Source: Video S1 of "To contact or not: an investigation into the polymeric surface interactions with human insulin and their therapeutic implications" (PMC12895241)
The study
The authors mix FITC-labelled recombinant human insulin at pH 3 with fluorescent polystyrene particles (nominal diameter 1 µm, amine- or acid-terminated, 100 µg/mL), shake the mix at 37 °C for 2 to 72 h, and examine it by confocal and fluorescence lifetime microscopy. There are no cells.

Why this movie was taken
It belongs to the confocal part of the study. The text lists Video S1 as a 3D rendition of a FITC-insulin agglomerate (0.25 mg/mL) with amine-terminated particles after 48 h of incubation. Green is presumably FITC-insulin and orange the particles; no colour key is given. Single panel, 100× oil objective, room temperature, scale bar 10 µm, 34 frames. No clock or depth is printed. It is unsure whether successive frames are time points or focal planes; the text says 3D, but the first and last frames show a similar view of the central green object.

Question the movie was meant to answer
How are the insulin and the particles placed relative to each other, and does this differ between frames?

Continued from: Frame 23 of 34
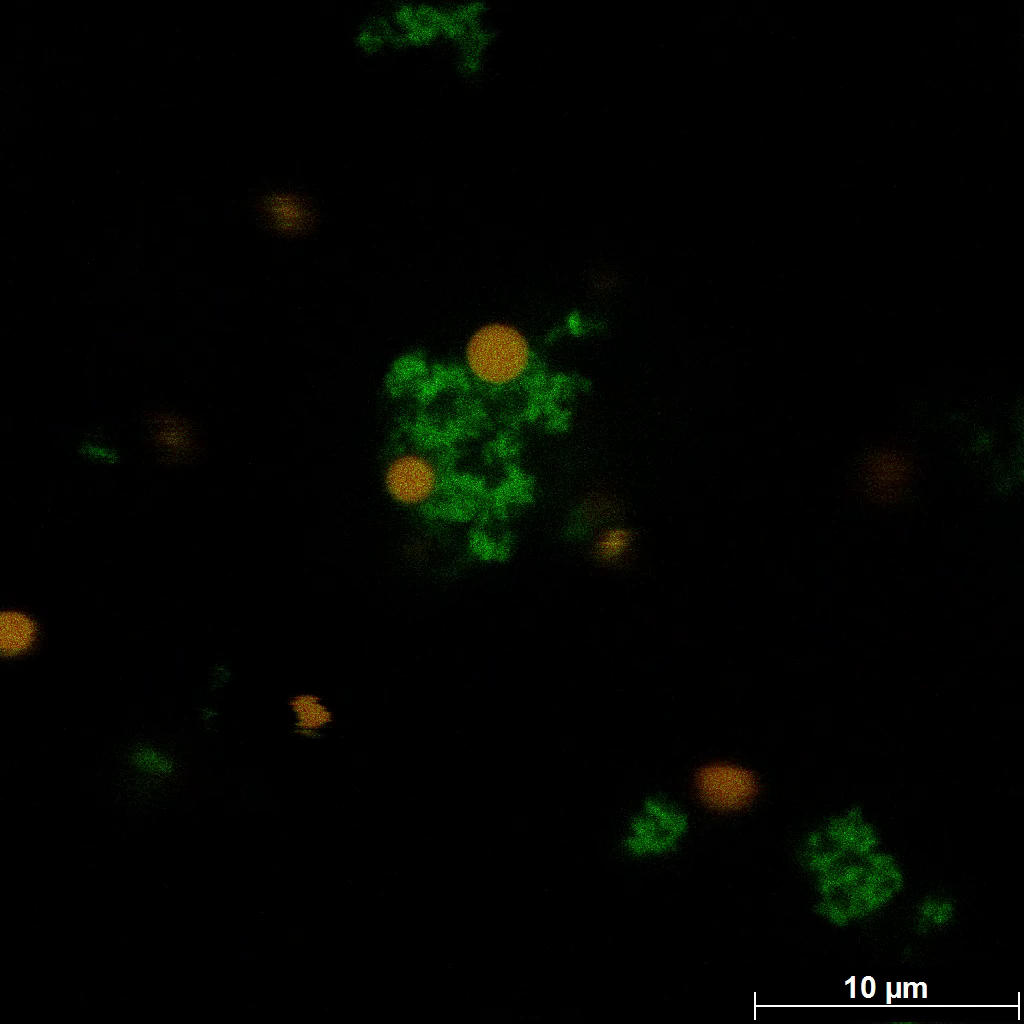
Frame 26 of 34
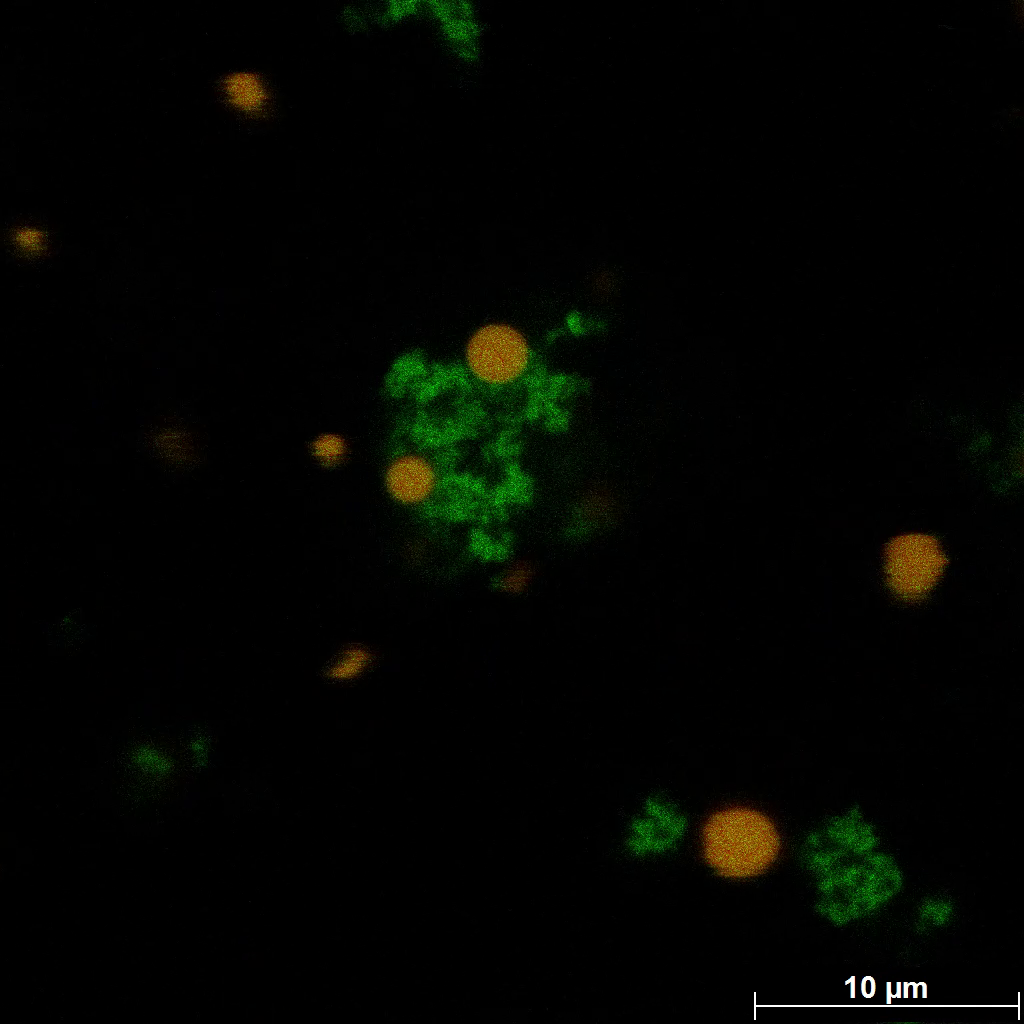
Free polystyrene still does not stick to insulin, even at close range. The large sphere near the two clumps dims, then returns to full focus between them, with a section about 2.9 µm wide. It slips past the smaller clump at about 0.5 µm or less and now lies about 0.6 µm from it and somewhat under 1 µm from the larger. All three are now sharp together, so these gaps are probably real rather than depth overlap. They are too wide for charge repulsion, which should reach only about 10 nm in acid this strong, so chance position is enough to explain them.

The small particle with the raised insulin signal stays beside the blurred pair, drifting along it toward the agglomerate's lowest lobe, then leaves, so that encounter did not last even though it probably carries insulin. It probably is the dim one now near that lobe, where contact is unclear. An insulin fragment also hovers beside the dim clump without fusing, so no growth by fragment addition is seen.

The second large sphere probably returns to focus without its upper insulin patch, so the patch was a passing fragment or has rotated out of section. The mobile insulin mass drifts back partly out of view, while the agglomerate keeps both marginal particles.

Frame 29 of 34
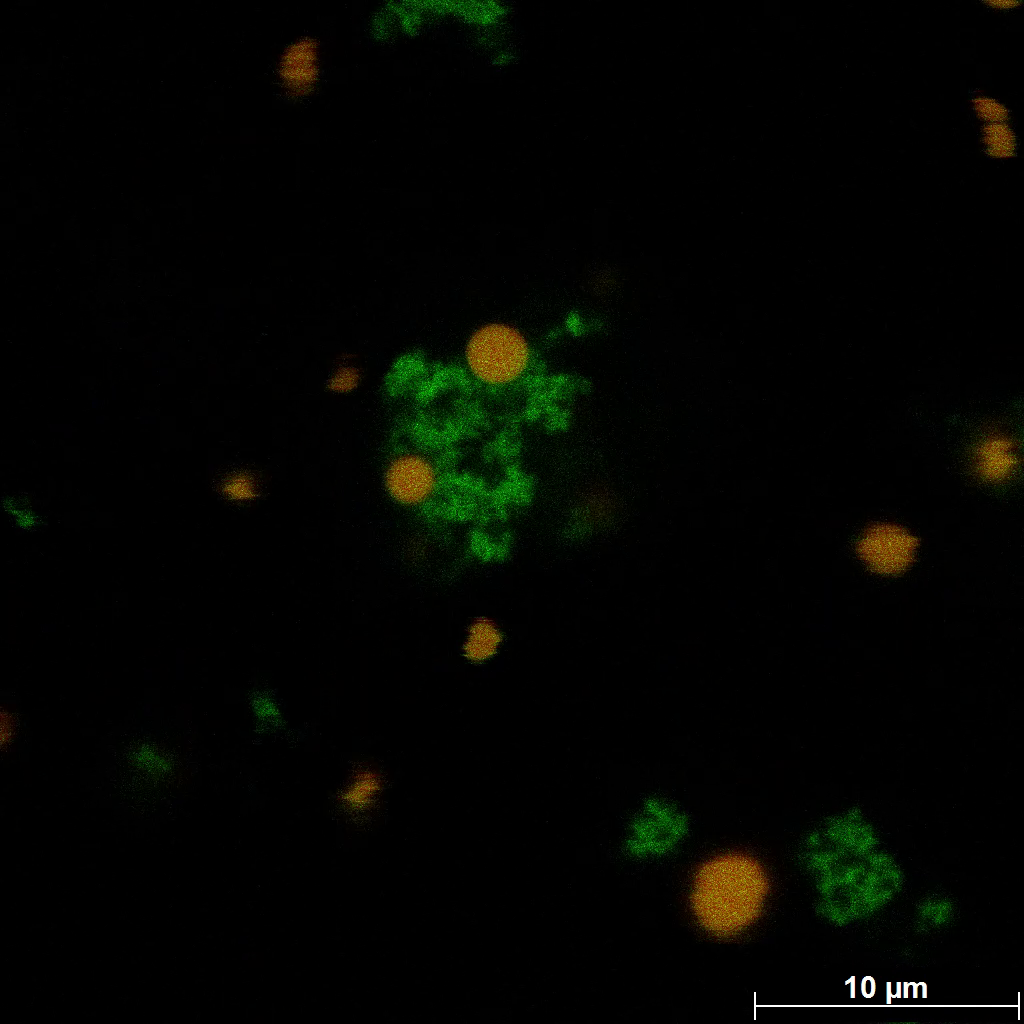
Free polystyrene still fails to join insulin even where it lingers. The large sphere between the two clumps makes two small steps toward the larger one, closing to about 0.5 µm or less, then moves about 2.2 µm away, leaving gaps of about 1 µm or more to both undeformed clumps. Diffusion alone explains this, since the visible gap is wider than charge repulsion should reach. A small particle also comes within about 1 µm of the large agglomerate's flank, near its lower marginal particle, and is gone from there a frame later.

The second large sphere looks different: an insulin-channel patch returns on its upper flank, stays on that side in the next frame as the sphere blurs, and fades when it refocuses. A small insulin fragment stuck to this sphere and rotating through focus now seems plausible, though a passing fragment is not excluded.

Two small particles travel together for about 1.9 µm while their axis rotates, suggesting a doublet. The insulin fragment drifts away from the dim clump rather than fusing, and the particle near the agglomerate's lowest lobe did not stay. The agglomerate keeps its two marginal particles.

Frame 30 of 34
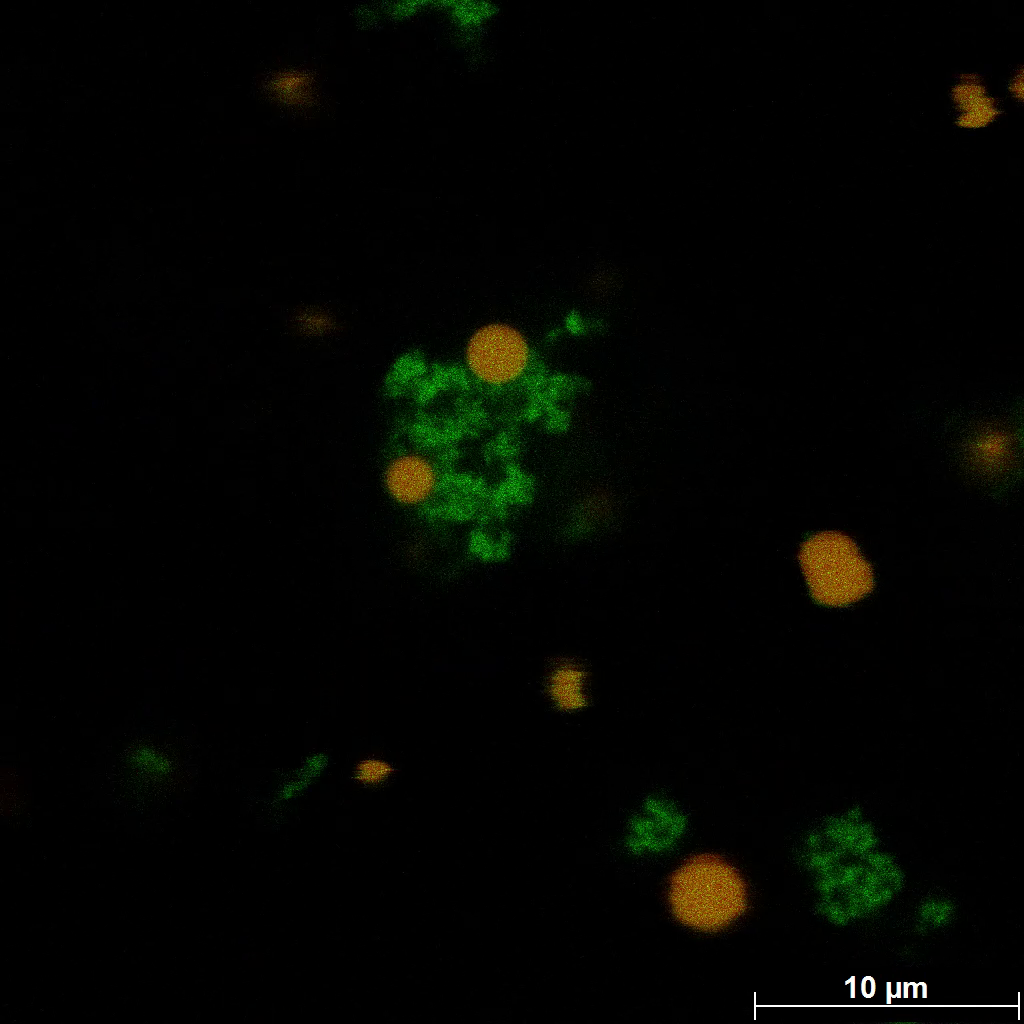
The free particles still pass insulin without being captured. The large sphere between the two clumps moves about 0.8 µm toward the smaller one, narrowing its gap from roughly 1.1 to 0.6 µm while opening more than 2 µm to the larger. Neither clump shifts or deforms, so this looks like another diffusive approach without visible contact.

The second large sphere travels about 2 µm and shows a larger, fuller section, probably after rising or sinking into focus; its oblique outline suggests motion during the scan. A compact insulin-channel spot lies on its upper flank again, but on the side opposite to where the earlier patch sat. A stuck fragment carried round as the sphere rotates would give this, so the idea gains some support, although a second passing fragment could look the same.

The suspected particle doublet stays together as it moves just over 1 µm, supporting real pairing. An insulin fragment, if the same one, drifts nearly 3 µm and appears as a slender rod, probably by tumbling side-on. The agglomerate keeps both marginal particles.

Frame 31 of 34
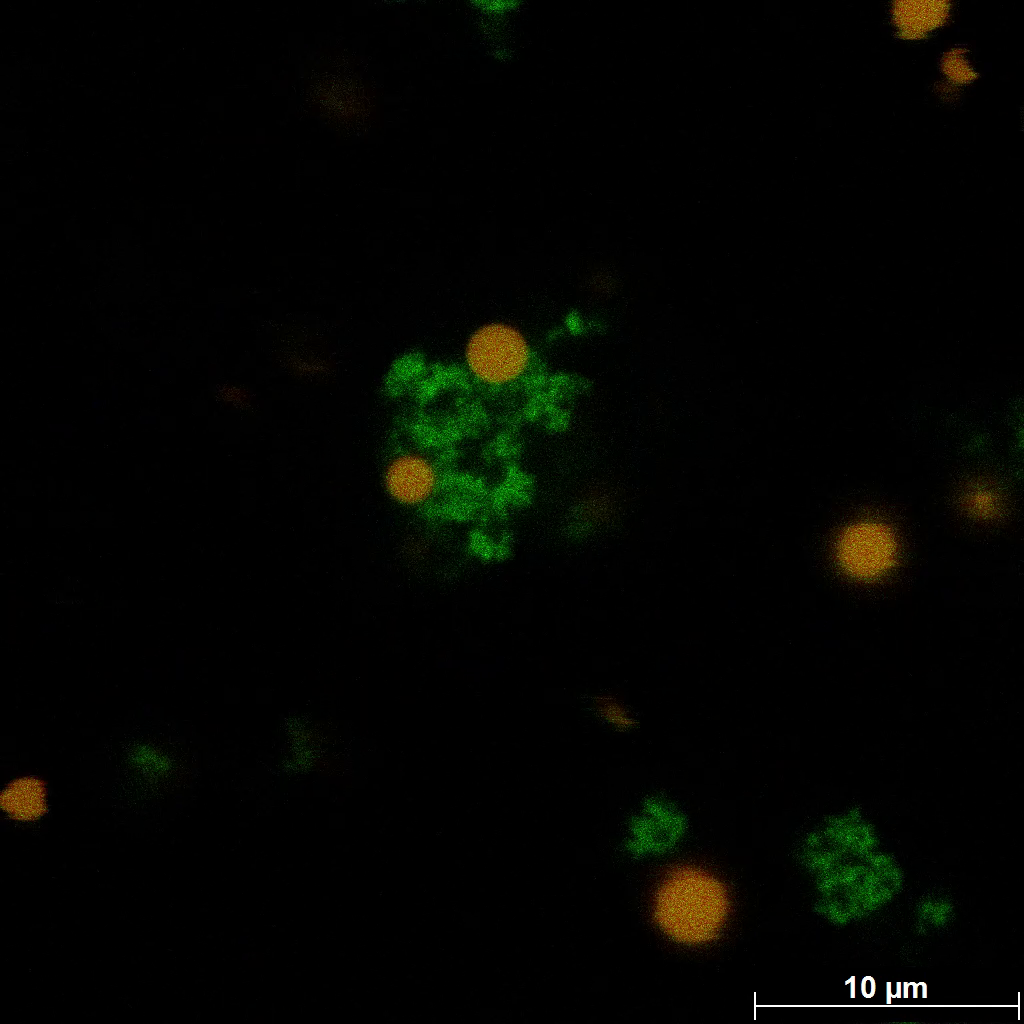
Diffusion still fails to bind free polystyrene to insulin. The large sphere beside the smaller clump moves about 0.8 µm, sliding around its lower side rather than closing in, so the gap stays between about 0.5 and 0.9 µm. The clump does not move or deform. Two frames of nearness could reflect a very weak attraction, but chance lingering of a slowly diffusing sphere is enough to explain it.

The second large sphere travels about 1.3 µm. Its bright section shrinks and gains a halo, so it has probably shifted in depth. No insulin patch is visible on it, which neither supports nor excludes a stuck fragment, since another part of the sphere is now in section.

The rod-like insulin fragment, if the same one, moves about 1.2 µm and fades without fusing with the dim clump. The particle doublet stays together while one member dims, as a joined pair tilting in depth would. The branched insulin mass moves mostly out of view. The agglomerate keeps its pores and both marginal particles, so the bound population remains stable.

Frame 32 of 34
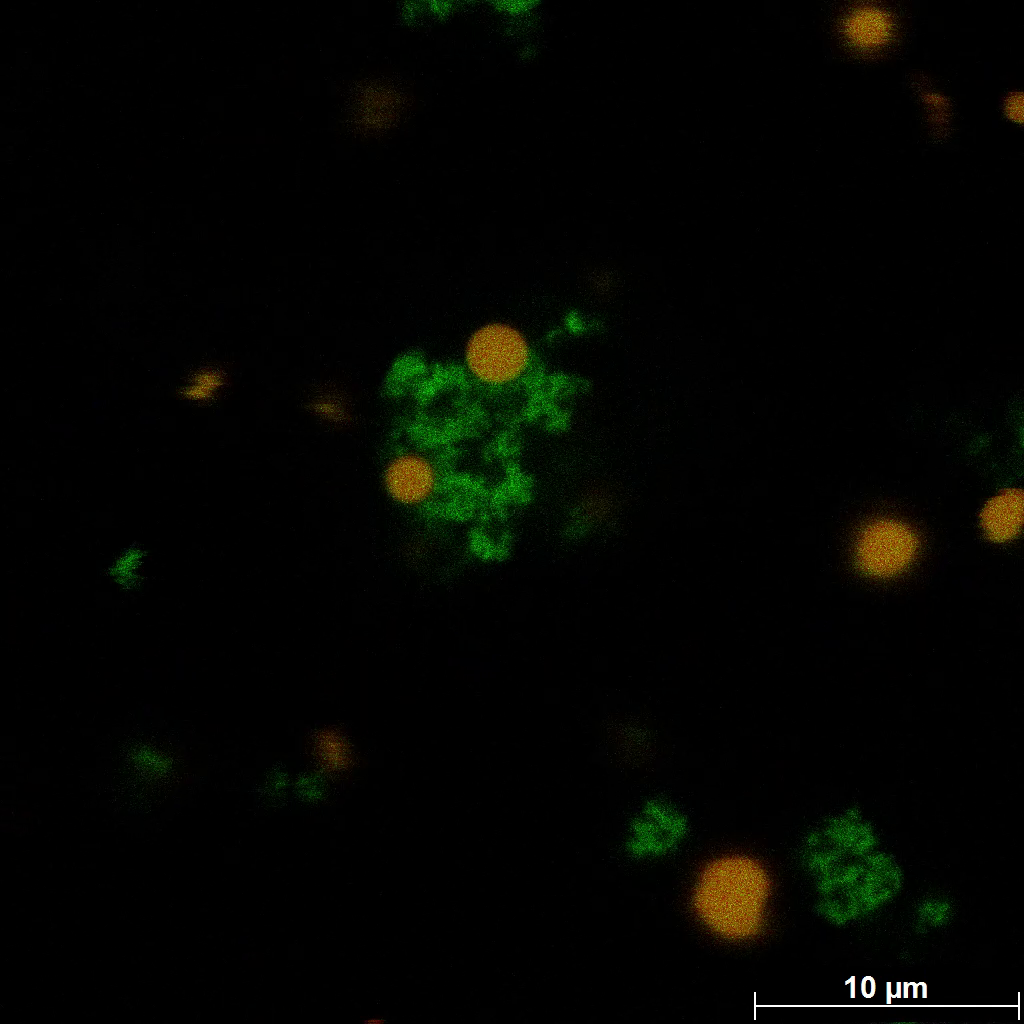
Free polystyrene again fails to stay with insulin. The large sphere that had lingered beside the smaller clump leaves by about 1.6 µm and now lies roughly 1.3–1.6 µm from both clumps. Neither clump is pulled or reshaped, so the weak attraction I allowed for loses support and chance lingering is enough. Its notched outline probably reflects motion during the scan.

The second large sphere moves only about 0.8 µm and shows no distinct insulin patch, so the stuck-fragment idea gains nothing. Its neighbour comes into sharp focus but stays far from touching it.

Near the dim clump, a free insulin fragment, if the same one, now appears as two small lobes with a blurred particle almost against them; one frame cannot separate binding from passing. A second fragment comes into focus without a visible particle, and the branched insulin mass drifts back into view. The large agglomerate keeps its pores and both marginal particles.

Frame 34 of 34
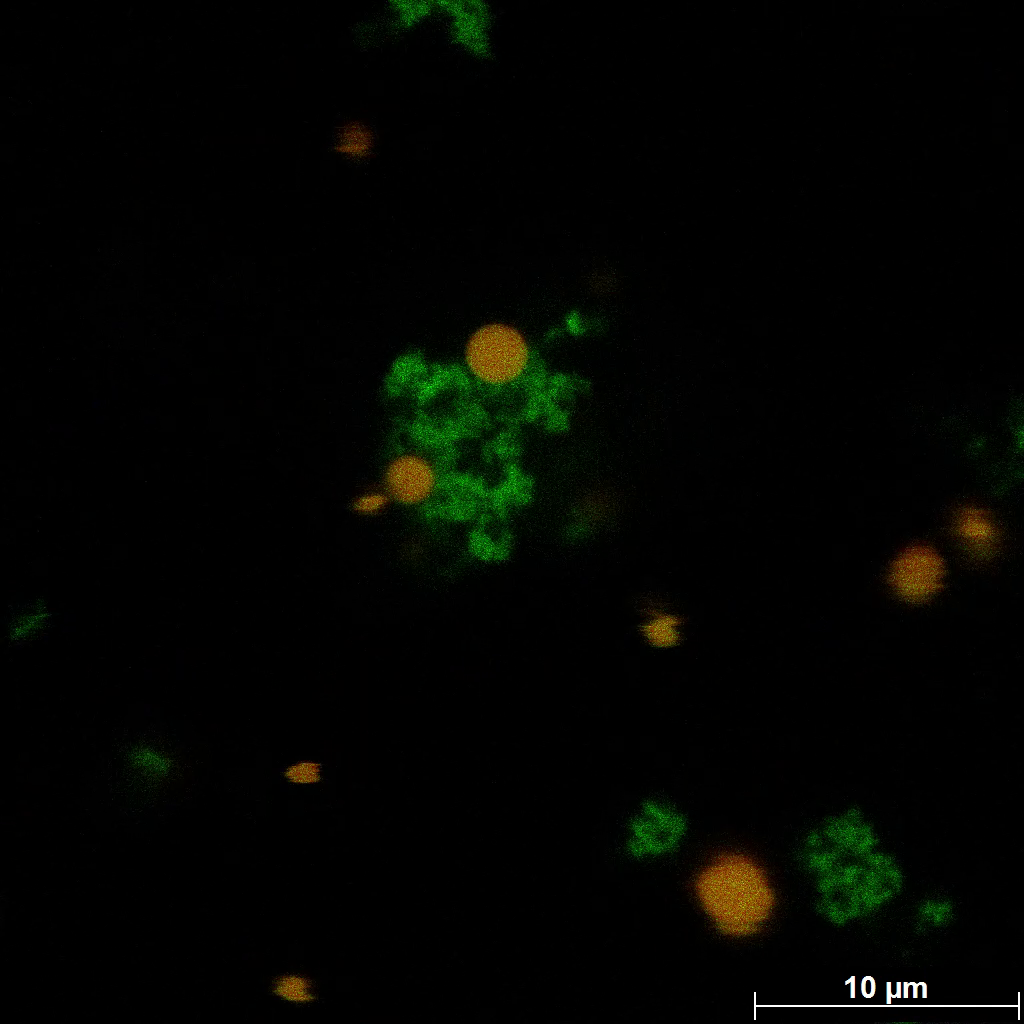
The final frames end with two close meetings, both between particles. A small sphere, probably one that moved about 4 µm along the large agglomerate's flank, now lies almost against its lower marginal particle. This is the last frame, so sticking cannot be judged. The second large sphere and its neighbour come within about 2.8 µm, centre to centre, and hold that spacing as their axis rotates, but a visible gap suggests chance company as readily as a doublet.

Near the dim clump, the insulin fragment and its blurred neighbour shift about 1 µm on similar headings. The particle then sharpens while the fragment vanishes, which favours passing over binding, although the fragment could have tilted out of focus. The sphere between the two clumps steps about 0.6 µm toward the smaller one and back.

The agglomerate keeps its pores and both marginal particles. Across the movie, two stable populations persist: a few particles held at one agglomerate's edge, and many free ones never visibly captured. When the held ones attached remains unseen.

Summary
At pH 3, insulin probably exposes hydrophobic patches and self-associates; in this sample, presumed FITC-insulin has already formed lumpy, porous agglomerates by frame 1. From frames 1 to 34 the system behaves as two populations. The large agglomerate, about 8–9 µm across, keeps two polystyrene particles at its margin, and neighbouring clumps stay in place, probably resting on the coverslip. Around them, free particles and insulin fragments move in mixed directions and pass in and out of focus. The mean squared displacement of the large sphere near two clumps grows in proportion to the number of frames, as Brownian motion predicts.

Free particles repeatedly approach insulin without lasting capture: one leaves a smaller clump by frame 5, and a large sphere meets another clump's edge at frame 22 and is gone by 23. That sphere, or another, slips between two clumps at frame 26 and lingers near them to frame 34. Like charges may limit adhesion at contact, but most gaps seen are far wider than charge repulsion should reach, so diffusion explains the separations. No agglomerate visibly grows, and no clock is shown, so rates cannot be given.

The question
Partly answered. Insulin and particles lie mostly apart, with patchy contact. In the large agglomerate, two particles sit at its edge in the imaged plane, and no particle shows a distinct insulin shell, though a thin layer would be unresolved. This arrangement does not differ between frames 1, 11, 18, 26 and 34. The free particles' positions do differ: frames 1–5, 22–23 and 26–32 show approach and separation. Because the fixed particles and lobes keep their sections while the free objects around them change completely, the frames fit repeated scans of one plane, not depth steps. The paper's other movie is the one that shows a rotating 3D rendition, so the listed 48 h and amine-terminated condition may not belong to this movie. It therefore cannot show whether particles lie inside or beneath the agglomerate, or when the held ones attached.

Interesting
1. The agglomerate retains two particles, but no free particle is seen to attach durably to insulin; the only free partners that stay together for several frames are two small particles (frames 28–32). Particles may be trapped during growth under shaking, or mature insulin surfaces may lose stickiness. The contrast is clear; the cause is a guess, and the last meeting, at frame 34, is unresolved. Adding differently labelled particles early or late, at varied salt, would test this.

2. A branched insulin mass drifts in view with no visible particle (frames 20–34), and other clumps also lack one in this plane. Insulin may aggregate without a polystyrene core, or after leaving a surface. I am moderately sure, since particles could lie out of plane. Fast z-stacks and particle-free controls would help.

3. Some free particles probably carry insulin. A small one, or more than one, shows a higher insulin-channel share than most particles its size (frames 4–7 and 18–25), and compact insulin patches appear on a large sphere at frame 8 and on its upper flank at frames 22, 27–28 and 30, on changing sides. The two channels stay aligned to within about 0.1 µm on that sphere however it moves, so movement between channel scans does not explain the patches, though a small fixed offset can give thin lower fringes. Passing fragments and particle-to-particle differences in emission remain possible; confidence is moderate to low. Unlabelled-insulin controls for bleed-through would decide.

